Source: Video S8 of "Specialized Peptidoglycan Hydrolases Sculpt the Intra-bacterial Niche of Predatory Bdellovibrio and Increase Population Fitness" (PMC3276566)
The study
Bdellovibrio bacteriovorus is a small bacterium that preys on other Gram-negative bacteria by entering their periplasm. The authors compare wild type with mutants lacking one or both of two genes (bd0816, bd3459) for PBP4-like peptidoglycan enzymes, and film encounters with prey.

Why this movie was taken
It is one of the examples used to classify what happens when two Bdellovibrio are attached to the same prey cell for at least 10 min. Here the predator is wild-type HD100 and the prey is E. coli K-12 MG1655. Predator and prey were mixed, left 10 min at room temperature, then immobilised on a 1% agarose-Ca/HEPES pad. Phase contrast, 100x objective, no fluorescent marker. Single panel; the prey cell of interest is at top left. Images were taken every 1 min and play at 7 frames per second; the file seems to contain repeated frames, so file frames may not each equal 1 min. No clock is printed. Scale bar 2 µm.

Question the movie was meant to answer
What becomes of each of the two attached Bdellovibrio, and of the prey cell, over time?

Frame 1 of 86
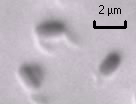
An E. coli cell, still a phase-dense rod about 1.7 µm long, appears to carry two wild-type Bdellovibrio. One shows as a thin, faint extension angling away from one pole. The second is probably the weak, curved body outlined by a halo at the opposite end, though its contact with the prey is hard to resolve.

From other work, an attached predator opens a small pore in the prey's outer membrane and wall, squeezes into the periplasm and reseals the entry site. Meanwhile its enzymes, including the PBP4-like DD-endopeptidases, cut peptide cross-links in the prey peptidoglycan. The loosened wall lets the rod round into a bdelloplast, in which the predator digests the cytoplasm and grows. That rounding is also thought to act as an occupancy signal that discourages a second predator (PMC4686830), so two predators on one cell put timing to the test: one may enter and shut the other out, both may enter, or the prey may burst.

At this point the prey has kept its rod shape and density, so its wall still bears load and its envelope seems intact; neither predator is visibly inside. Of the neighbours, one is a short, smooth oval, while the other is wedge-shaped with a denser band along one side, possibly a prey already invaded, but a single frame cannot settle that.

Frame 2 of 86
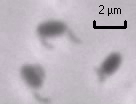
Both Bdellovibrio are outside the E. coli and held at opposite ends of it, so the contest for entry is still open. A sharper focal plane now resolves the doubtful second predator as a thin, curved cell meeting the prey near one pole; the first projects from the other pole. Each seems to touch by one end, as expected from other work, where Bdellovibrio attaches by the pole opposite its flagellum and uses pili there.

The prey looks somewhat plumper, but the focus shift could account for that, so I would not yet call it rounding. It is still dense and elongated, with no sign of lysis. Peptidoglycan cutting may already have begun at either contact, though nothing here shows it.

The oval neighbour, which I called smooth, has a small dense projection at one pole, possibly a predator. A curved Bdellovibrio-like cell also lies beside the wedge-shaped neighbour, without clear attachment.

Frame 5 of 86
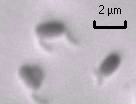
Both Bdellovibrio are still outside the E. coli, each keeping its contact near an opposite end, and neither has visibly shortened as it would if its body were passing into the periplasm. The interval probably holds only one new time point. Holding station without advancing fits the slow step before entry, when, from other work, a predator commits to the prey and works a pore through its outer membrane and wall, but that work is invisible here.

The prey is a dense, slimmer-looking rod again, so its earlier plumpness was probably focus and its wall still holds its shape.

The wedge-shaped neighbour's dense band has become less distinct with the same focus change, which weakens my suggestion of a predator inside it. The curved cell remains by its tip, and the oval cell's projection now looks more like a thin, attached Bdellovibrio.

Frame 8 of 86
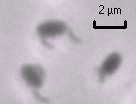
Both Bdellovibrio remain outside the E. coli, still at the attached, pre-entry stage. Only one new time point appears here, probably about a minute on. Better focus now shows the second predator joined to the prey by one tip near the pole, its curved body hanging free, so its attachment is firmer than I first allowed. The first holds the opposite pole. Any apparent shortening of either is too small to separate from the focus change, so I see no entry yet. The prey is still a dense rod: if wall cutting has begun, it is probably too local to let the cell round up.

The wedge-shaped neighbour again shows a dense diagonal band beside a paler lobe, so my weakening of the invaded-prey idea was premature. The band could be a predator inside or the prey's own cytoplasm drawn away from a widened periplasm. The curved Bdellovibrio outside it now appears attached by its tip, so that cell may also face more than one predator.

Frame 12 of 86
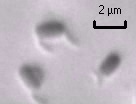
Both Bdellovibrio are still outside the E. coli, so neither has visibly entered about one new time point later. The one at the far pole keeps its length and angle. The curved one also keeps its place and reach, and the paler gap at its contact appears with a focus change that puts bright edges on every cell, so I do not read it as detachment.

Both predators staying put suggests stable attachment at two separate sites, and neither has a visible head start. Any pore-making is probably still confined to the small contact patches: the prey remains an elongated, dense rod, showing neither the rounding expected from widespread wall cross-link cutting nor the loss of density expected from lysis.

The wedge-shaped neighbour's band has blurred again with focus, so its coming and going says nothing about progress inside that cell; whether it has been invaded stays open. Its external Bdellovibrio remains beside its tip.

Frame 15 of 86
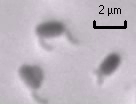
Both Bdellovibrio are still attached outside the E. coli, and neither has visibly begun to enter over what is probably one more minute. The curved predator again runs unbroken from the prey's surface near one pole, which confirms that it had not let go, and most of its body still hangs free. The predator at the opposite pole also keeps nearly its full reach; its slimmer, more bent outline comes with the sharper focus. A body moving into the periplasm should shorten steadily outside, and neither does, so both are probably still preparing their entry sites. The prey remains a dense rod, so any wall cutting has not yet cost it its shape.

The wedge-shaped neighbour now shows two lobes with a shallow notch and a Bdellovibrio clearly joined to its narrow end. Its odd shape would fit an altered, already invaded prey, but no predator inside is resolved. The oval cell's projection looks forked, so it may carry two predators rather than the one I suggested.

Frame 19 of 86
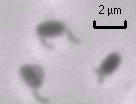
Both Bdellovibrio are still attached outside the E. coli, so the system remains in the pre-entry stage one new time point later. The curved predator now bows away from the prey less and lies slightly closer to it. That could be its free body flexing or pivoting about the attached tip, or a first slight advance. The difference is only about 0.1 µm, and other cells' outlines shift almost as much, so I would not call it entry unless the shortening continues. The predator at the opposite pole keeps its length and contact.

The prey is still a dense, elongated rod. Its slightly softer outline probably reflects focus rather than a wall loosened enough for rounding, and it shows no loss of contents.

In the wedge-shaped neighbour, the paler lobe again stands apart from the dense band, still compatible with an invaded prey but not diagnostic. Its external Bdellovibrio stays joined at the narrow end without visible shortening, so no entry is evident there either.

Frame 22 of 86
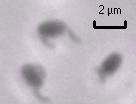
Both Bdellovibrio are still attached outside the E. coli, and neither has advanced over probably one new time point. The curved cell's free end stands about as far from the prey as in the last frame, and about as far as in an earlier frame of similar focus, so the slight nearing I noted last time has not continued. Its attached end looks broader and denser where it meets the surface, but that comes with softer focus and also fits a body flexing or folding against the prey. The predator at the opposite pole keeps its length and angle, so the two are still in step.

The prey remains a dense, elongated rod. If either predator has breached the envelope, the opening is well sealed and wall cutting has not yet rounded the cell. A long hold with no advance fits slow work at the contact sites, where from other work the predator must open a pore before its body can pass, but that work is not visible here.

The wedge-shaped neighbour's external Bdellovibrio looks straighter but stays attached, which suggests flexing rather than entry.

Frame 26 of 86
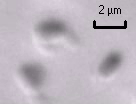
Both Bdellovibrio are probably still outside the E. coli, waiting at their attachment sites. A strong focus change blurs every cell, but a faint trace of the curved predator's free body persists beneath the prey, about as far out as before. A cell steadily feeding itself through a pore should have lost outside length, so this favours a body flexing about its attached tip over one starting to enter. The pale gap at its contact resembles the one seen with an earlier defocus, after which the attachment reappeared, so I would not infer release. The predator at the opposite pole keeps roughly its reach and angle.

The prey remains dense and elongated, with no sign of rounding or lysis. The oval cell's projections have faded along with the focus, which cannot be taken as entry there.

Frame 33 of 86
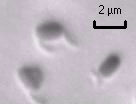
Both Bdellovibrio are still attached outside the E. coli, but the prey may be starting to lose its rod shape. Over what are probably two new time points, the prey has come to look a little shorter and deeper, with a paler bulge on the side facing the curved predator and its densest cytoplasm along the opposite side. This could mean that wall cross-links are being cut beyond the contact sites, letting turgor round the cell. A similar plumpness earlier vanished with focus, however, so it needs to persist. The prey has not lost density as a lysed cell would.

The curved predator is again continuous with the prey near its pole, confirming that it never let go. Its free body still hangs well outside, and the other predator keeps nearly its full reach, so any wall softening would be preceding visible entry by either.

The oval cell's forked projection is back, so those probable predators had not entered. The wedge-shaped neighbour's Bdellovibrio also remains outside.

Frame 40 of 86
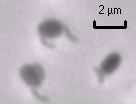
The E. coli is probably rounding up while both Bdellovibrio remain outside, so its wall seems to be loosening before either has visibly entered. Over what are probably two new time points, the prey shortens from about 1.6 to 1.5 µm and becomes slightly deeper; as a rod at the start it was about 1.7 µm. The plumpness I doubted last time has now persisted through a change of focus, and the oval neighbour shows no such change of proportions, making wall remodelling the better reading. The paler flank is gone, so that was probably optical.

The likely cause is predator enzymes, including the PBP4-like endopeptidases, reaching the periplasm through one or both attachment sites and cutting cross-links well beyond them. Which predator supplies them cannot be told. The prey stays dense, so its contents are retained. The curved predator's free end lies slightly nearer, but without clear shortening, and its partner keeps most of its reach.

The wedge-shaped neighbour also looks rounder, with its Bdellovibrio still outside; the oval cell's forked projection persists, consistent with two attached predators.

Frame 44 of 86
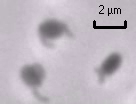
The Bdellovibrio at the far pole is now entering the E. coli, while most of the curved one is still outside. In one abrupt step, probably about a minute, the far-pole predator's reach beyond the prey edge falls from about 1.2 to 0.7 µm. The prey outline at its contact swells into a dense shoulder, as expected if the predator's front end has slid under the outer membrane. Focus is an unlikely cause, because the neighbour's attached Bdellovibrio keeps its full length.

The long hold followed by a fast advance suggests that making the pore was the slow part. What drives the body inward is not visible. From other work, pulling by pilus retraction was proposed, but mutants lacking the retraction motors still form bdelloplasts (PMC4237445), so another force may do the work. Entry comes after the prey had begun to round, consistent with a wall already loosened.

The prey stays dense, so the opening is leaking little. The curved predator's end is slightly nearer and fainter, too small a change to call entry.

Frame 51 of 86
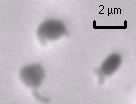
Both Bdellovibrio are now entering the same E. coli, almost in parallel, so the first to advance has not shut its partner out. Over probably two new time points, the far-pole predator's outside reach drops in steps from about 0.7 to 0.35 µm, and the shoulder at its contact smooths into the prey outline, as if the front of its body has moved deeper into the periplasm. The curved predator draws in over the same steps, from about 0.55 to 0.3 µm, leaving a short stub near its pole. The neighbours' attached predators keep their lengths, so focus is a poor explanation. The slight nearness of the curved cell that I discounted last time may have been the start of this.

The far-pole cell's lead is therefore only a minute or so. Probably both had pores ready before either could reseal or toughen the prey wall against the other. The prey remains dense and plump, so two openings have not caused visible lysis. Neither predator is fully inside yet.

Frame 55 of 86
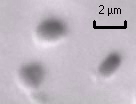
Both Bdellovibrio are probably still completing entry into the E. coli, but this interval cannot show whether either is fully inside. With only one new time point, both remaining outside stubs disappear into a smooth prey outline. The oval neighbour's forked projection vanishes in the same defocus, and the wedge-shaped cell's long attached Bdellovibrio fades to a smudge, so short stubs could be hidden just as easily. An earlier, similar defocus did leave a trace of the curved predator's free body beneath the prey. Its absence now fits most of that body having passed into the periplasm, as the preceding shortening suggested.

The prey remains a plump, dense oval, so two entry sites have caused no visible lysis. Its envelope is probably closing tightly around the predators as they slide in, holding the cytoplasm in place, though resealing itself cannot be seen. A return to focus with both poles bare would establish double entry.

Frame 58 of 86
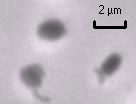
Both Bdellovibrio have now most likely entered the same E. coli, leaving one intact bdelloplast with two occupants. This is the return to focus I was waiting for: the neighbours' attached predators are clear again outside their prey, while the curved predator's site on this prey is bare and at most a faint point remains at the far pole. Detachment could also bare the poles, but the stepwise shortening of each predator argues for entry. Neither body can be picked out inside, perhaps because both lie against dense prey cytoplasm. The prey's area is about 15% larger than just before the first advance and its core somewhat denser, while the oval neighbour is unchanged. Two added bodies would do this, although a rounder, thicker cell could also look denser.

Counting from the far-pole predator's first advance, entry took only about four minutes, after a much longer attached wait. The near-synchrony probably let both through before the wall changes made by one could exclude the other.

The prey is a smooth, dense oval, so its cytoplasm has been retained despite two breaches. That fits well-sealed entry sites and a wall loosened by cross-link cutting but not destroyed. Digestion of its contents is not yet evident.

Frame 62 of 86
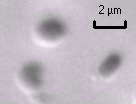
The E. coli remains an intact, plump bdelloplast, probably with both Bdellovibrio inside, over what is likely a single new time point. No predator body reappears at either pole, but this adds little to the case for double entry. The focus change also hides the oval cell's forked projection and reduces the wedge-shaped cell's attached Bdellovibrio to a smudge.

The prey's density now seems concentrated toward one side, with a softer margin and a bright edge opposite. The neighbours show similar edges, so I would not read this as cytoplasm shrinking away from a widened periplasm or as a predator coming into view. The cell keeps its size and most of its density, so neither breach has led to visible bursting.

From other work, resealing the entry site and digesting the cytoplasm come next, the latter over hours. A lack of visible change within minutes of entry is therefore expected and does not show that the predators are inactive.

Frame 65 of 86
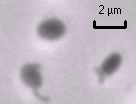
Both Bdellovibrio most likely remain inside the E. coli, and this second clear view strengthens the case for double entry. The predators on both neighbours are sharp again outside their hosts, yet neither pole of this prey carries a stub. Detached cells could have drifted away, but the earlier stepwise shortening at both poles still makes that less likely.

The bdelloplast is evenly dense again, so the one-sided density I noted last time was optical. It stays slightly longer than deep: the wall has loosened but probably still limits rounding, and the retained density means neither breach has emptied the cytoplasm. Digestion is still not visible.

The wedge-shaped neighbour has changed shape. Since the last clear view, much of its paler side lobe has gone, leaving a straight, slightly notched flank beside the dense body, while the oval cell in the same focus is unchanged. A membrane or periplasmic bulge may have drawn in, or another cell pressed against the flank may have moved; the movie does not tell which. Its long Bdellovibrio stays outside, as do the oval cell's two probable predators, so long attachment alone does not ensure entry.

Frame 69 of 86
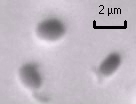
The bdelloplast holds steady, most likely with both Bdellovibrio inside, over what is probably one more minute. This milder defocus still leaves the neighbours' attached predators faintly traceable outside their hosts, while neither pole of this E. coli shows even a comparable trace. That modestly supports double entry, though it cannot show the occupants themselves.

The prey keeps its plump oval outline and most of its density, so the twice-breached envelope is still holding the cytoplasm in. The paler flank facing the curved predator's former site comes with a bright edge that the neighbours share, so it is not evidence of a predator or of cytoplasm drawing back. The absence of further rounding over these last minutes suggests that wall cutting has slowed or that the remaining cross-links still carry load. From other work, PBP4-like cutting acts mainly early in invasion, which would fit, but enzyme activity is not visible here.

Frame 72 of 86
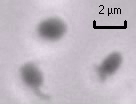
The bdelloplast is still intact, most likely with both Bdellovibrio inside, and nothing in it has measurably changed over what is probably one new time point. This is a third clear view in which the attached predators on both neighbours reappear outside their hosts while this E. coli has bare poles, so double entry still fits best, although the occupants themselves cannot be resolved.

The prey is again evenly dense, which confirms that its paler flank was optical. Its plump oval shape persists, so the remaining wall still holds the cell together and the cytoplasm has not visibly drained through either entry site. Any digestion is too early or too slight to see.

The wedge-shaped neighbour has now lost the last of its side lobe and appears as a smooth oval with a dense core. This completes the change that began a few minutes ago and has left the cell narrower than before, so it is not rounding. The core's retained density argues against lysis of the whole cell; whether a bulge was drawn in or a separate body left the flank cannot be told. Its predator remains largely outside.

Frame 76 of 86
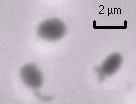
The bdelloplast remains stable, most likely with both Bdellovibrio inside, over what is probably one new time point. Sharper focus shows each neighbour's attached predators more distinctly, yet this E. coli still has two bare poles, so nothing suggests that either predator has backed out. The prey's smooth, dense oval shows that its envelope still holds the cytoplasm. Its slightly slimmer profile comes with the crisper edges and is not a return toward a rod.

The wedge-shaped neighbour keeps its smooth oval shape in this sharper view, without the side lobe, so the loss was real and not a focus effect. It is now about 1.5 µm long and 1.0 µm wide, more elongated than the nearly round outline it had before losing the lobe. Its external Bdellovibrio bends more sharply but keeps most of its length, which fits flexing about an attached tip rather than entry; the paler contact resembles earlier gaps that closed again.

The oval cell's forked projection now splits clearly into two short arms, strengthening the case for two predators waiting there outside a still elongated prey.

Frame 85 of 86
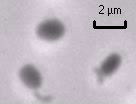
The encounter ends with the E. coli as a stable bdelloplast, most likely with both Bdellovibrio inside. Over what are probably two more time points, the prey keeps its size, its smooth plump outline and its even density, and both poles stay bare while the neighbours' attached predators remain clear. So neither predator appears to have backed out, and the twice-breached envelope still holds the cytoplasm. The occupants cannot be resolved, and the movie is too short to show whether both will grow or how they will share one prey.

The wedge-shaped neighbour remains a smooth oval without its side lobe, so that change has lasted, and its Bdellovibrio again runs almost continuously from the narrow end, so the paler contact was not detachment. The oval cell still carries its two short arms. Two wild-type cells can therefore most likely both enter when they advance nearly together, even after the prey has begun to round. From other work, rounding by the PBP4-like enzymes is held to discourage a second entry (PMC4686830); how often it does so needs counts of many cells and the comparison with the mutants.

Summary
Bdellovibrio attaches to prey, opens a pore and enters the periplasm, while, from other work, its enzymes loosen the prey wall so that the rod becomes a rounded bdelloplast. The file holds 25 distinct images, about one per 3.5 file frames, so I count 24 min in all, and the times are approximate. Two wild-type predators stayed attached near opposite ends of a dense E. coli rod for about 12 min (frames 1–40). The prey began to shorten and deepen at about 10–12 min (frames 33–40), while both predators were still outside. The far-pole predator then advanced abruptly at about 13 min (frame 44), and the curved one was clearly drawing in by about 15 min (frame 51). Both sites were bare, or nearly so, at about 17 min (frame 58) and stayed so in every clear view to the end, about 24 min (frame 85). The prey remained a smooth, dense oval, so its cytoplasm was retained despite two probable breaches. The movie shows no digestion or predator growth.

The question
Both Bdellovibrio most likely entered the same E. coli, nearly in step, and it became one stable bdelloplast without visible lysis. The movie answers this largely but not completely. Frames 1–40 show both attached outside, frames 44–51 show each shortening outside the prey, and frames 58, 65, 72 and 85 show bare poles while the neighbours' predators remain visible, which argues against focus hiding them. Stepwise shortening favours entry over detachment, but neither occupant is resolved inside, and final entry passed largely through a defocused interval (frame 55). Other wild-type examples from the study differ: in Video S7 one predator enters and the other stays outside, and in Video S9 the second follows into prey already rounded. So this movie shows one possible outcome. It does not show whether both survive, and one example cannot show how the enzymes affect double entry.

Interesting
1. The prey began to round before either predator visibly advanced, and both then entered within a few minutes. The single wild-type entry in Video S1 has the same order, with the prey's length-to-width ratio falling from about 2.7 to 2.0 before the predator shortens. In Video S11, where two double-mutant predators enter, the prey keeps a ratio of about 2. Wall-cutting enzymes may therefore act through the attachment site and set the prey's shape without being essential for double entry. I am fairly sure of the order, less of whether softening by one predator helps the other. Labelled prey peptidoglycan with differently tagged predators would test it.

2. The bdelloplast is larger after entry (about 1.5 × 0.95 µm at half contrast, area about 1.1 µm², frames 76–85) than when first rounded (about 1.5 × 0.8 µm, about 0.95 µm², frame 40). Most of the rise comes as the predators advance, and the oval neighbour does not change. In the single entry of Video S1 the prey's area stays level. The volume of two occupants and a stretched periplasm could explain this. Confidence is low to moderate, because blur affects the edges and these are single cells. Membrane and cytoplasmic markers, comparing single and double entries, would test it.

3. The wedge-shaped neighbour became nearly round by frames 44–58, then lost a paler side lobe in steps between frames 58 and 72, ending as a narrower, smooth oval with a dense core, while its attached predator stayed outside. A bulge of its envelope may have drawn in, or a second cell lying against its flank may have entered or moved off. I am confident of the shape change, which the oval cell in the same focus does not share, but not of its cause. Fluorescent predators and a prey membrane label, filmed from first contact, would distinguish these.

